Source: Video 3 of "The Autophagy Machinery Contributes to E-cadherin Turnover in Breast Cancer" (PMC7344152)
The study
The authors change autophagy in human breast cancer cell lines (MDA-MB-231, HCC1937, MCF7), using nutrient starvation, drugs or gene silencing, and examine the adhesion protein E-cadherin, cell shape and cell-cell contacts.

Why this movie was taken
It is one of a set of live time-lapse movies of cell layers accompanying the cell-cell adhesion experiments. The file has no descriptive caption or label, so the cell line and condition are unsure: the cells are probably HCC1937, and the condition may be untreated medium, starvation in Hanks' balanced salt solution, rapamycin (an mTOR inhibitor that activates autophagy) or DTT (which reduces disulfide bridges). It is a single-panel, greyscale transmitted-light movie with no fluorescent marker. The methods give one image every 20 min for 20 h, which fits the 60 frames. No clock or scale bar is visible in the first and last frames; when filming began relative to any treatment is not stated.

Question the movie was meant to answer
How do the shape, contacts and arrangement of the cells in the layer behave over time under this condition?

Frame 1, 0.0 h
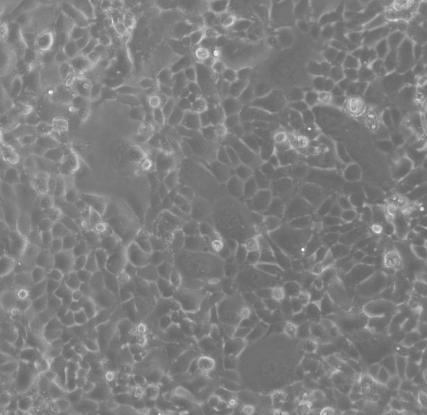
This is a confluent sheet of human breast carcinoma cells, probably HCC1937, held together by adherens junctions. In such cells, E-cadherin on neighbouring membranes binds through its calcium-dependent outer domains. Inside the cell, catenins couple it to cortical actin, so each cell's shape reflects a balance between adhesion, cortical tension and spreading on the substrate. Junctions stay dynamic because E-cadherin is continually internalised, then recycled or degraded. The experiment asks whether changing autophagy, or breaking disulfide bridges if this is the DTT condition, alters that balance; the treatment here is not known.

At the start the layer is epithelial and cohesive: most cells are small polygons packed edge to edge, sharing continuous phase-bright borders, with more elongated cells between the islands. Cell size is very uneven. Some broad, smooth areas are probably giant, thinly spread cells, since at least one has a rounded outline and granular interior, but the most featureless could be gaps in the sheet; whether neighbours move into them should help decide. Scattered round, refractile cells sit on or in the layer, either in mitosis or dying and being shed; the granular clusters look more like dying cells and debris. Contrast comes from thickness and refractive index, so E-cadherin itself is not seen.

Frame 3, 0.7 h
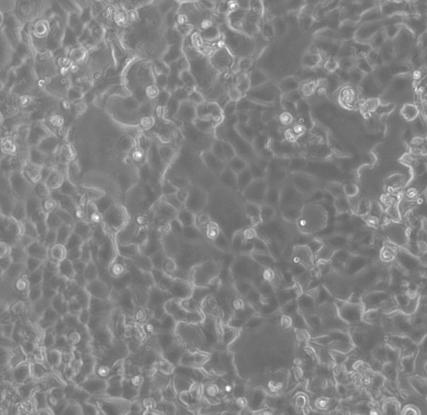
The sheet is starting to contract into thicker, rounder-edged groups, so cortical tension seems to be outweighing adhesion and spreading in places. Beside the elongated smooth area, most neighbouring cells change little in the first 20 min, although one edge on its far side is already thick and rounded at 0.3 h. By 0.7 h the cells border a new clear zone with thick, scalloped, phase-bright margins, as expected of cell edges that have let go and drawn back. Similar arcs appear elsewhere, while many polygonal cells keep their contacts, so the loosening is patchy.

Actomyosin probably drives this recoil, since 40 min is too fast for lost E-cadherin synthesis alone. DTT acting directly on adhesion proteins would fit such speed, but medium exchange or cooling could also do it. Focus has softened, so fainter borders are not proof of lost junctions. A smooth circular outline near the layer's middle, present and empty at 0.3 h, now has a refractile body at its edge; it could be a swelling cell, a bleb or a small opening, and the body arrived after it. Neighbours have not moved into the large smooth areas, leaving their identity unsettled.

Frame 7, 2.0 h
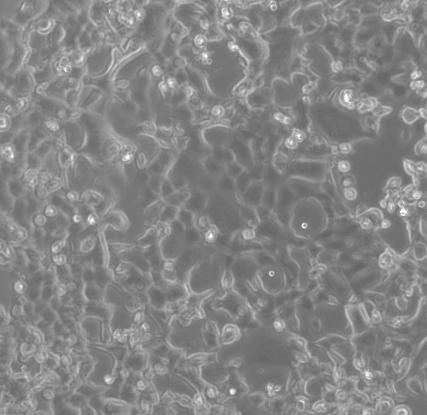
The sheet keeps pulling apart into islands, with cells now losing hold of the substrate as well as of one another. The gap on one flank widens mostly between 0.7 and 1.4 h, then slows sharply, as if tension there has been spent or the remaining anchors hold. Cells along its scalloped margin round into bright spheres. A thin, taut strand bounds the elongated smooth area where it meets the gap, as the free edge of a stretched, spread cell would. Beside it, straight parallel cell edges look taut, probably under actomyosin tension between surviving attachments. Another clear zone opens in the upper layer with thick curled margins, so loosening is spreading, although a central patch of polygons stays joined.

Continued opening over two hours makes a brief cooling or medium-change shock less likely, but DTT, starvation and simple overcrowding remain possible. The smooth circular outline has enlarged further and now contains the refractile body, and a second surrounds another; swelling vacuoles, blebs or fluid blisters could each explain them. Rounding could be death or mere detachment, but mitosis also occurs in such layers: at the patch's edge, one sphere is single through 1.7 h and two joined lobes at 2.0 h, as in division, though splitting during death could look the same.

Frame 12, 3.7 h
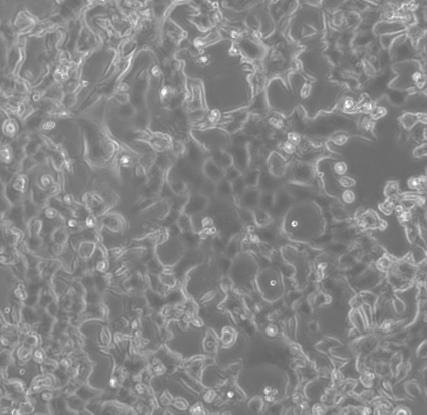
The sheet is now retracting in discrete steps, as expected when individual anchors give way under sustained contractile tension. On the flank, the taut parallel edges shorten after about 2.4 h as the cells behind them draw in, exposing more substrate under a curved new margin. Three rounded cells stay nearly in place on the cleared surface, so they have lost neighbours but probably keep some substrate attachment; one becomes more elongated, which argues against simple detachment. The thin strand persists.

In the upper layer the gap squares off mainly between 2.7 and 3.1 h, its straight, stepped borders suggesting cells stretched between surviving anchors. The elongated smooth area narrows while a clear zone with a scalloped edge opens beside it, so it is more likely a thin, spread cell or cells contracting than a gap.

The central polygons remain joined, so adhesion has not failed uniformly. The circular outlines enlarge slowly, fitting gradual fluid accumulation, though their nature is unresolved. Progressive retraction does not distinguish DTT from starvation.

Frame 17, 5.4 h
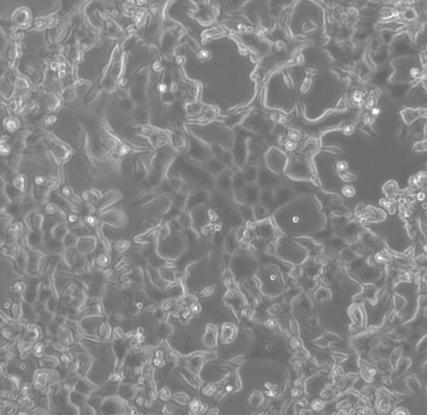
The layer is shifting from opening new gaps to reorganising under tension, with cells around the clearings pulling their edges into smooth, thick arcs. The upper gap widens only modestly but loses its square corners. The neighbouring gap's zigzag lower margin becomes a smooth curve on its flank side, mostly by 4.7 h, while one cusp stays pinned by paired strands. Some point anchors have probably given way, leaving tension running along the edge, perhaps through actin cables shared across junctions. Cells between the two gaps draw into a narrow cord with parallel, taut edges, so they still hold together end to end.

Beside the flank gap, a block of cells gains sharp, bright borders as it thickens, while the three rounded cells stay put and the central polygons remain joined.

From about 4.4 h, a taut strand pulls the larger circular outline into a point and a clear space opens below it. This corrects my simple fluid-swelling reading: the structure is mechanically tied to its neighbours, perhaps as a thin cell or a gap bounded by cells. Surviving adhesion argues against wholesale E-cadherin loss, but the treatment remains unknown.

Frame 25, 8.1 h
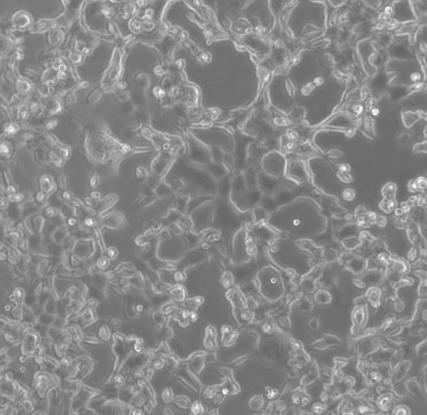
The layer is thinning into a network of cords as its remaining cell bridges are stretched and split, and the long-intact central patch is now involved. Between the neighbouring gap and the flank gap, the broad bridge narrows by 6.4 h. From 6.8 h it separates into two taut, diverging cords around a new clear triangle. The cords persist to 8.1 h, so contacts along them still carry load, probably through actomyosin, while side-to-side contacts fail.

In the central polygons, a curved margin that is faint at 5.4 h brightens gradually and is sharp by 8.1 h, suggesting that cells there are slowly thickening and letting go. This revises my picture of a stable core: its loosening was delayed.

Beside the flank gap, a thin cell draws in its tapered end and becomes oval by about 6.4 h. A stranded cell in the neighbouring gap becomes two-lobed by 7.8–8.1 h, through either retraction or division. The three rounded cells barely move, and no sheet closes the gaps. Slow, uneven failure favours tension acting on weakened adhesion, but does not identify the treatment.

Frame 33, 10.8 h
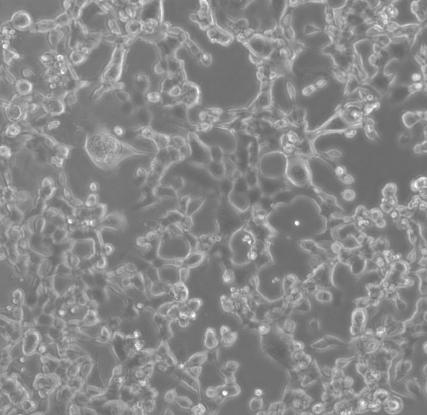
The network is losing some of its last internal partitions, so neighbouring clearings are starting to join. The oval outline beneath the larger one stays closed, with its refractile particle intact, through 10.2 h. By 10.5 h its side has opened and the particle has broken into faint fragments, and by 10.8 h the curved strand beside it has largely given way. After hours of slow stretching, this looks like rupture under tension, perhaps with a dying cell in the wall. It favours these outlines being cell-bounded spaces or thin cells over persistent vacuoles.

Individual cells are also contracting. The granular giant cell pulls in its thin skirt to become a sharp teardrop, and in the honeycomb a thinly spread cell thickens into an oval, so substrate spreading is failing too. Nearby, an elongated pair starts to break into small beads between 10.5 and 10.8 h, suggesting blebbing death; adjacent cells stay smooth, so the slight focal shift at 10.8 h does not explain it. The flank cords persist, and the stranded two-lobed cell stays paired, leaving division unsettled. Death may contribute to the loosening, or follow from it.

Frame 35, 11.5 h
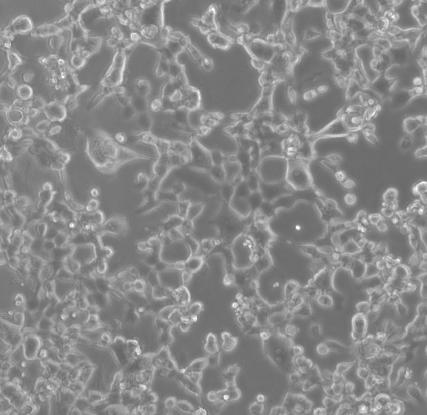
The network has mostly settled into a slow phase: its main cords still carry load while individual cells let go. The two diverging flank cords stay straight and taut, and the three rounded cells beside them hold position, so surviving contacts still balance contraction.

The clearest failure is in the lower part of the layer, where a spindle-shaped cell becomes a round body with a thin trailing process by 11.2 h and keeps that form at 11.5 h. It has probably lost adhesion at one end and pulled its cytoplasm toward the other, leaving a retraction fibre. Nearby, the pair that began to bead at 10.8 h draws back from a clearing, and its remaining smooth lobe also breaks into small bright beads by 11.2 h, consistent with spreading blebbing death. At the same clearing's upper end, a smooth arched margin appears, so tension is still extending some gaps.

The stranded cell remains two joined lobes. The larger one looks subdivided only while the focus is soft, so this is not evidence of fragmentation, and division or constriction of one cell both remain possible. No sheet advances to close the gaps.

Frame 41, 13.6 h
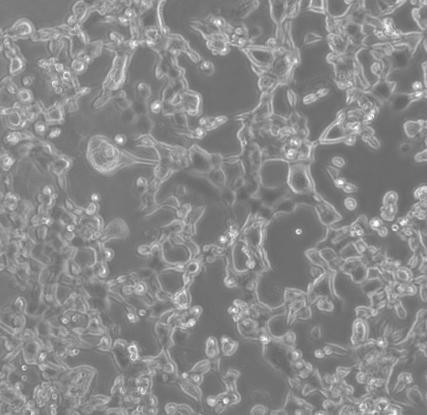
The network is breaking at its remaining thin bridges and recoiling toward stronger anchors. Between 11.5 and 12.5 h, the strand separating the larger outline from the space below frees one end and shortens toward the flank, joining the two clearings. This confirms that the outlines had become spaces bounded by cells.

On the opposite margin, a thin-walled polygonal cell lets go of the central patch from about 12.5 h. It rounds by 12.9 h and becomes a cluster of bright beads by 13.2–13.6 h, so here detachment precedes probable blebbing death.

The flank cords stay taut, but from 12.9 h their fork moves outward along a short shared stalk, shrinking the triangle. They may be zipping together through surviving adhesion, or simply settling into a new balance of tension.

The giant cell retracts its skirt into a rounder body with a thin tail. The stranded lobes remain joined and smooth, without the beads that mark the dying cells nearby.

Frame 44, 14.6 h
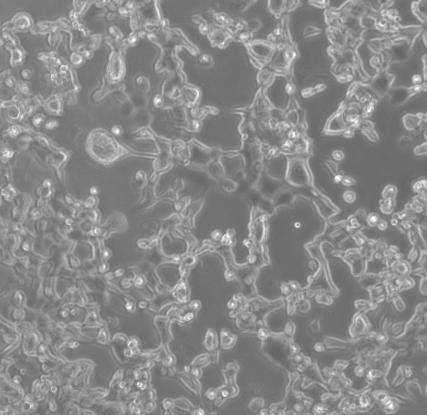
The network's flank bridge has now failed: its two cords, which shared a short stalk onto the central patch, stay attached through 14.2 h and let go by 14.6 h. The fork draws back to a blunt corner, the patch loses its stub, and the neighbouring and flank clearings join. Lengthening of that stalk was therefore probably part of progressive failure, not a lasting new balance of tension. The cords still meet around a smaller triangle, so their mutual contact outlasted the attachment to the patch.

The patch is also contracting internally. Its smooth, box-shaped area narrows, mainly by 14.2 h, as granular material gathers at its upper corner, suggesting that a bordering thin cell has rounded or blebbed. On the opposite side, a cell's tapered end lets go and curls into a rounded lobe by 14.6 h, while beaded, probably dying cells separate from a straightening cord.

The three rounded cells and the stranded lobes largely persist, and no cells spread into the merged clearing.

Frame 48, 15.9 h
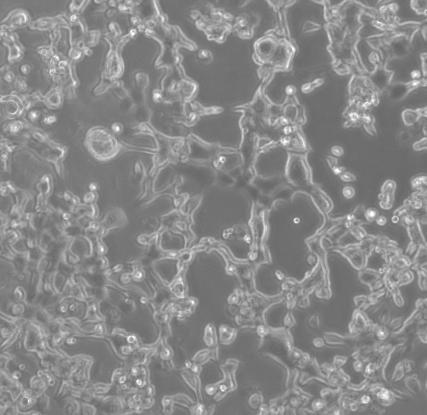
Contraction is now collapsing the structures that broke free, and one detached cell reaches lysis. The flank cords' small triangle rounds from a sharp corner to a smooth loop by 14.9 h, holds through 15.3 h, then crumples into a compact beaded clump by 15.6 h. With its outer anchor gone, the loop probably kept its shape through cortical tension until the cells in its walls failed. The beading suggests blebbing death, but folding of retracting cells could contribute.

On the patch's other side, the cell cluster that had detached and beaded is still bright spheres at 14.6 h, swells into a pale, translucent balloon at 14.9 h, and is only a granular remnant by 15.3 h. Blebbing followed by swelling and lost refractility fits secondary necrosis, the fate of apoptotic cells in culture when no phagocyte clears them (PMC5216131). This is the strongest sign so far that some detached cells die.

Above the central patch, cells round into a thick-walled knot, mostly by 15.3 h, yet stay tethered above and below, so contraction continues where contacts survive. The patch's lower tapered cell keeps its pointed end until 15.6 h, then blunts it by 15.9 h, probably releasing an adhesion. The three rounded cells and stranded lobes persist, and the gaps remain uncolonised.

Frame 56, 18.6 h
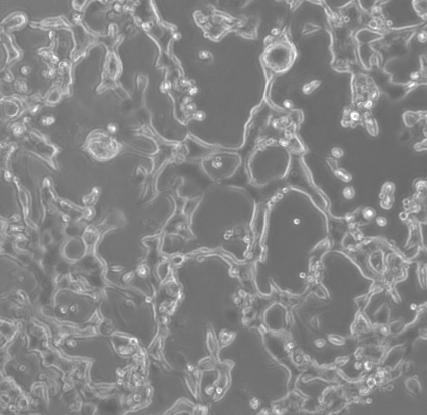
Loosening has now reached the densest part of the layer, farthest from the flank clearing, where packed cells draw into cords around new smooth spaces. Texture-free area there, meaning clearings plus very thin cells, stayed near 10% until 11.5 h, was 13% at 15.9 h and is 21% at 18.6 h. These cells held together longest, probably because crowding gave them more neighbours, but the same tension is opening them.

Elsewhere the network rounds its openings as small side anchors fail. The flank-facing clearing in the patch keeps two scallops until 17.3 h. At their cusp a granular body forms by 17.6 h and becomes a row of bright beads by 18.6 h, leaving one smooth arch. The cusp was probably a cell or process pinned to the substrate, and its release, with likely blebbing death, lets tension straighten the edge. Across the upper gap, the patch's pointed corner smooths by 17.6 h and the opposing tapered cell shortens to a bright bead by 18.3 h.

The box-shaped space and the one holding a refractile particle become rounder, closed outlines, so contractility and some cell-cell contact persist in their walls. Above the patch, the two-lobed knot compacts into a ring by 18.3 h, drawing its lower tether into a thin strand. The three rounded cells persist, and no sheet spreads into the gaps.

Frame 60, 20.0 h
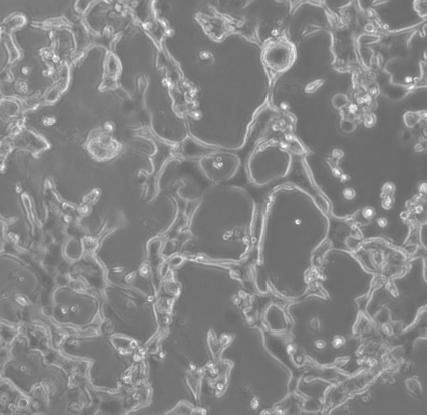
The network ends the recording still under tension, while cells that have come loose continue to break down. Beneath the patch's broad smooth area, the cord keeps its arch through 19.3 h and is nearly straight by 19.7 h. Its side anchors have probably slipped, so the cells along it still pull on one another end to end. Opening of the layer has not levelled off: texture-free area rises from 27% at 18.6 h to 31% of the field at 20.0 h, and to 25% in the part that stayed dense longest.

A granular cluster on the far side of the flank clearing pushes out smooth lobes by 19.3 h, and these swell into pale, translucent balloons by 20.0 h. The loss of refractility again suggests water entering cells whose membrane is failing, as in secondary necrosis. A spindle-shaped cell near the three persistent rounded cells also breaks into beads by 19.3 h, and the giant cell crumples from a rounded body into an irregular clump.

The beads at the former cusp largely merge into the smooth margin, so they may have been transient blebs or a retracting process rather than the dying cell I suggested. No gap has healed, so adhesion was weakened unevenly, by a treatment still unknown.

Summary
Cells in a carcinoma sheet keep their shape by balancing E-cadherin adhesion and substrate anchorage against actomyosin tension. These molecules are known from other work; none is labelled here. At 0.0 h the cells form a near-confluent layer of joined polygons and some very broad cells. By 0.7 h some edges are drawing back, and by 3.7 h cells have opened several clearings and rounded along their margins, while a central patch stays joined. From 5.4 to 10.8 h the cells between clearings are drawn into taut cords, the patch begins to loosen, and clearings start to merge. The flank bridge lets go by 14.6 h and its remnant collapses by 15.6 h. Opening is fastest late: texture-free area (clearings plus very thin cells) stays near 15% of the field from 2.0 to 10.8 h, then doubles to 31% at 20.0 h as the densest part of the layer also opens. Survivors end as a network of cords around smooth, rounded openings. Isolated cells bead, and some balloon (14.9 and 20.0 h), probably dying. Contraction probably pulled apart weakened contacts unevenly, and no sheet was seen to close a gap.

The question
The movie answers the question partly. It clearly shows what the layer does: polygonal, cohesive cells (0.0 h) retract from one another and from the substrate (0.7–3.7 h), elongate into cords (8.1–10.8 h), and end as a perforated network with rounded, dying cells (20.0 h). Contacts often fail side to side before they fail along the cords, so adhesion is weakened but not abolished. Two unlabelled companion movies of the same frame number help: in Video 1 the layer develops no such clearings, and in Video 2 rounded gaps crossed by taut strands appear from about 4–5 h. Imaging alone is therefore an unlikely cause, although those layers look different from the start. The movie cannot say why contacts fail. The authors report elsewhere that activated autophagy sends E-cadherin to autophagosomes and disrupts junctions between breast cancer cells (PMC8699259), so starvation or rapamycin could fit. DTT, crowding or general toxicity could too. Without a condition label or an E-cadherin signal, nothing can be concluded about autophagy from this movie.

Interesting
1. Cells around the gaps replace scalloped edges with smooth arcs (3.7 versus 20.0 h), yet the gaps do not close. Surviving junctions may share a contractile actin cable while crawling fails. Keratinocytes can close non-adhesive gaps by such cables if the gap is small and junctions are intact, but MDCK cells do so poorly (PMC4309897). The smoothing is clear; the cable is a guess. Image actin, myosin and E-cadherin live, cut an edge by laser, and add a myosin inhibitor.

2. Some openings come to hold a small refractile body. In one, the outline is empty at 0.3 h, a body lies at its edge at 0.7 h and inside by 1.4 h, then stays almost in place to 20.0 h, so it probably settled there. In the dense part, though, two bodies are present by 10.8 h, before a space clears around them by 18.6 h. Shed cells might seed some openings, with low confidence. Track nuclei and a death reporter before each opening forms, with confocal sections to exclude fluid blisters.

3. A granular giant cell contracts to a teardrop (10.8 h), rounds on a thin tail (14.6 h), and ends as an irregular clump (20.0 h). Giant, possibly polyploid, cells may hold on longer than neighbours before failing. The shape change is clear; ploidy and resistance are guesses. Measure DNA content, focal adhesions and death timing by cell size.

